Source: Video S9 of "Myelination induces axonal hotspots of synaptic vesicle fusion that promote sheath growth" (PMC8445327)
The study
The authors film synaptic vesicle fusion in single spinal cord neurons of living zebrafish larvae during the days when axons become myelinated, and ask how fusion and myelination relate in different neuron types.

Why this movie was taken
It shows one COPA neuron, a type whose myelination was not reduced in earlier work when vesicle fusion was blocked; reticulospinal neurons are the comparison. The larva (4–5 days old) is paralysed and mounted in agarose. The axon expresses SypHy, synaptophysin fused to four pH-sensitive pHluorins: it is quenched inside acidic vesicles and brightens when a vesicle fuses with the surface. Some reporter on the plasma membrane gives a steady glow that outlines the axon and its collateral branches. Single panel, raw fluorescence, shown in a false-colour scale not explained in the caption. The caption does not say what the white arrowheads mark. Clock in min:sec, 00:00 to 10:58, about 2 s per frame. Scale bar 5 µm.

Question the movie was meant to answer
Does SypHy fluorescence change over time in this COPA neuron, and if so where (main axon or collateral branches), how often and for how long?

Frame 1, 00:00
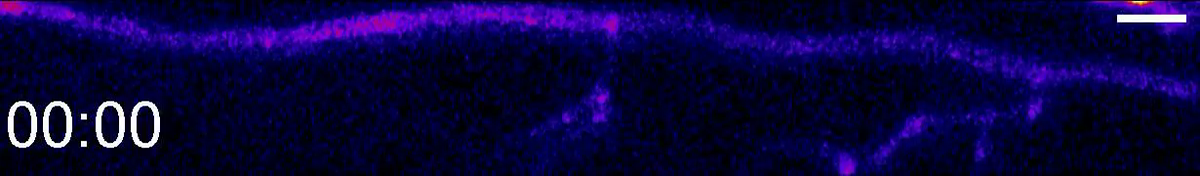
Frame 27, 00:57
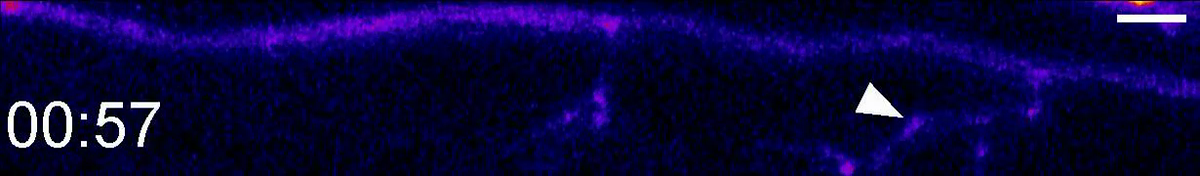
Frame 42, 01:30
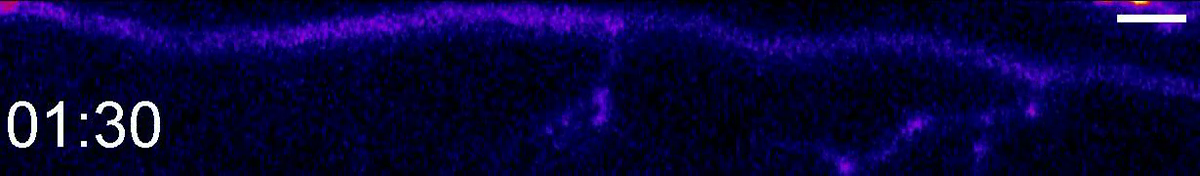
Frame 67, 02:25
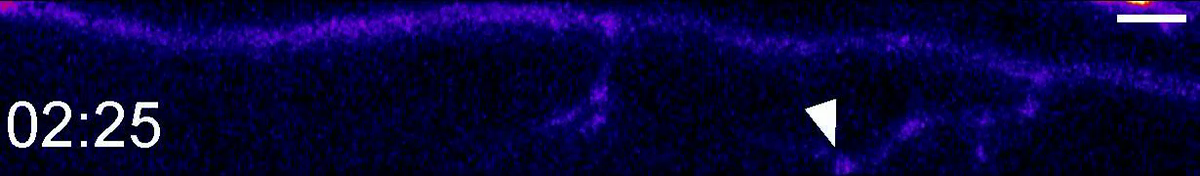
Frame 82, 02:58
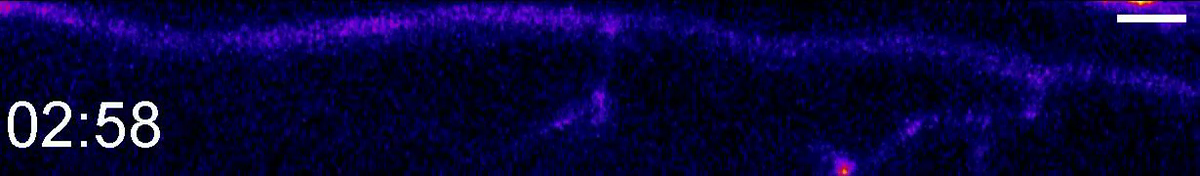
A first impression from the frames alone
Fusion is concentrated on the thin collaterals, although most of the axon length in view is shaft. Seen: six clear and one probable SypHy rises fall on collaterals, against two clear and two probable on the shaft. The authors' final arrowheads mark five collateral sites and one shaft site. By the scale bar, roughly 85 µm of shaft is in view and only about 30 µm of collateral, so clear events per unit length are several times more frequent on collaterals. Inference: this neuron may direct its release machinery to presynaptic boutons and leave the stretch that oligodendrocytes can wrap mostly silent. That could explain why blocking release left the myelin of this neuron type normal in earlier work (PMC4906267), whereas reticulospinal axons release along the shaft and depend on it (PMC11427734). Rare shaft fusion does not contradict this, because the difference may be one of rate and place.

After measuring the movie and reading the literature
Vesicle fusion favours side branches, as already published
In one filmed spinal cord neuron, strong vesicle fusion events were about four times more frequent per micrometre on thin side branches than on the main axon, a borderline difference in ten events that the source paper already plots across cells, showing this very neuron.

The question was where vesicles fuse in one COPA neuron: on thin, synapse-bearing side branches or on the shaft that oligodendrocytes wrap.

The limits come first. This is one cell with ten accepted events. A paired test across COPA cells, and a manipulation of shaft fusion alone, would be needed to generalise or assign a cause; neither is possible here. The bias also depends on event strength. At a loose threshold the counts are 8 on collaterals and 10 on the shaft, and it disappears (p=0.46). Some of those weak calls are noise, since shuffled frames give 5.3 and 3.3, but some shaft ones may be real small events.

For stronger events the reader's direction holds. At z>5, 7 of 10 events fall on collaterals, about a third of the traced length, a 4.4-fold excess per micrometre (two-sided p=0.039). At z>6 it is 6 of 9 (ratio 3.8, p=0.07). Counting sites gives p=0.10. The authors' own marks are 5 to 1. The collaterals measure about 45 µm, not 30.

The shaft's standing glow is not the reason: artificial events of the measured size were recovered equally in both places.

In three control reticulospinal movies, the authors' marks per length show no collateral bias (ratios 1.29, 0.86 and 0.69), and the silenced one has a single mark. No second COPA movie exists.

The source paper already contains this. Figure 7E plots both rates, with COPA medians I read as about 7 on the axon and 34 on collaterals. The text reports lower axonal but unchanged collateral fusion relative to reticulospinal neurons and offers it as the reason myelination differs. Figure S4A shows this same neuron, and S4B reports larger events on collaterals, which agrees with the bias being clearest for strong events.

The interpretation is partly supported. Low shaft fusion in COPA cells is shown by the authors; that it explains normal myelin after toxin is untested inference. This shaft is not silent: my rate of 19 per 100 µm per hour is near the reticulospinal median, though one of the three events drifts and may be transport. Most of the shaft in view is drawn as wrapped, and fusion is lower in wrapped regions (Figure 7G), so myelin itself may contribute.

Verdict: a borderline but plausible pattern in this cell, already plotted and explained by the authors. The nearest earlier work, PMC4906267, imaged release in COPA collaterals; the passages I read make no shaft comparison. Novelty is very low.

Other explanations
1. Chance in one neuron: for, p 0.02-0.10 and loss of the bias at z>4; against, same direction in the population plot. About 15%.
2. Weak shaft events below threshold: for, eight or so extra weak shaft calls at z>4, against 3.3 expected from shuffled frames; against, no excess sensitivity on collaterals for events of the counted size. If these are real, the shaft has many small events and the bias is in event size as well as number; the paper reports smaller axonal events in COPA (Figure S4B). About 10% as the main cause.
3. Shaft quiet because it is mostly wrapped: for, Figure S4A shows this cell with roughly 22 µm unwrapped (my estimate), and fusion is lower in wrapped regions (Figure 7G); against, unmyelinated COPA axons are also low (Figure 7F), and two of three shaft events lie in stretches drawn as wrapped. A contributor, about 35%, compatible with the main explanation.
4. Transport counted as fusion: the event at 234 drifts; removing it would strengthen the bias.

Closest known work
Nearest: PMC8445327 (the source; opened): same cell, measure and explanation. Left as new: only a per-length count in this one cell with a sensitivity test.
PMC4906267 (opened): toxin leaves CoPA myelin normal; sypHy imaged in terminal collaterals of both types and reduced by toxin in both; the passages read describe no shaft comparison.
PMC11427734 (opened): review; similar collateral and shaft frequency in reticulospinal neurons and subtype-specific dependence; the passages read do not discuss COPA fusion sites.
PMC11150666 (opened): blocking release does not change oligodendrocyte process coverage of CoPA axons; the passages read do not measure where fusion occurs.
PMC6739339 (search abstract only): vesicles exocytose at ensheathment sites.

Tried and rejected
Masking by shaft glow as main cause: not supported by injection, assuming a linear colour scale and one spot size. Repeated frames: only the frozen tail. Background strips: peaks up to z 4.6 besides overlay arrowheads. Not counted: the slow rise near frame 50 on the first collateral, two calls at the left image edge at z 4.8-5.6, and all z 4-5 calls; including the last removes the bias. The first submission's unequal treatment of one collateral event at z 5.1 was replaced by a uniform threshold sweep.

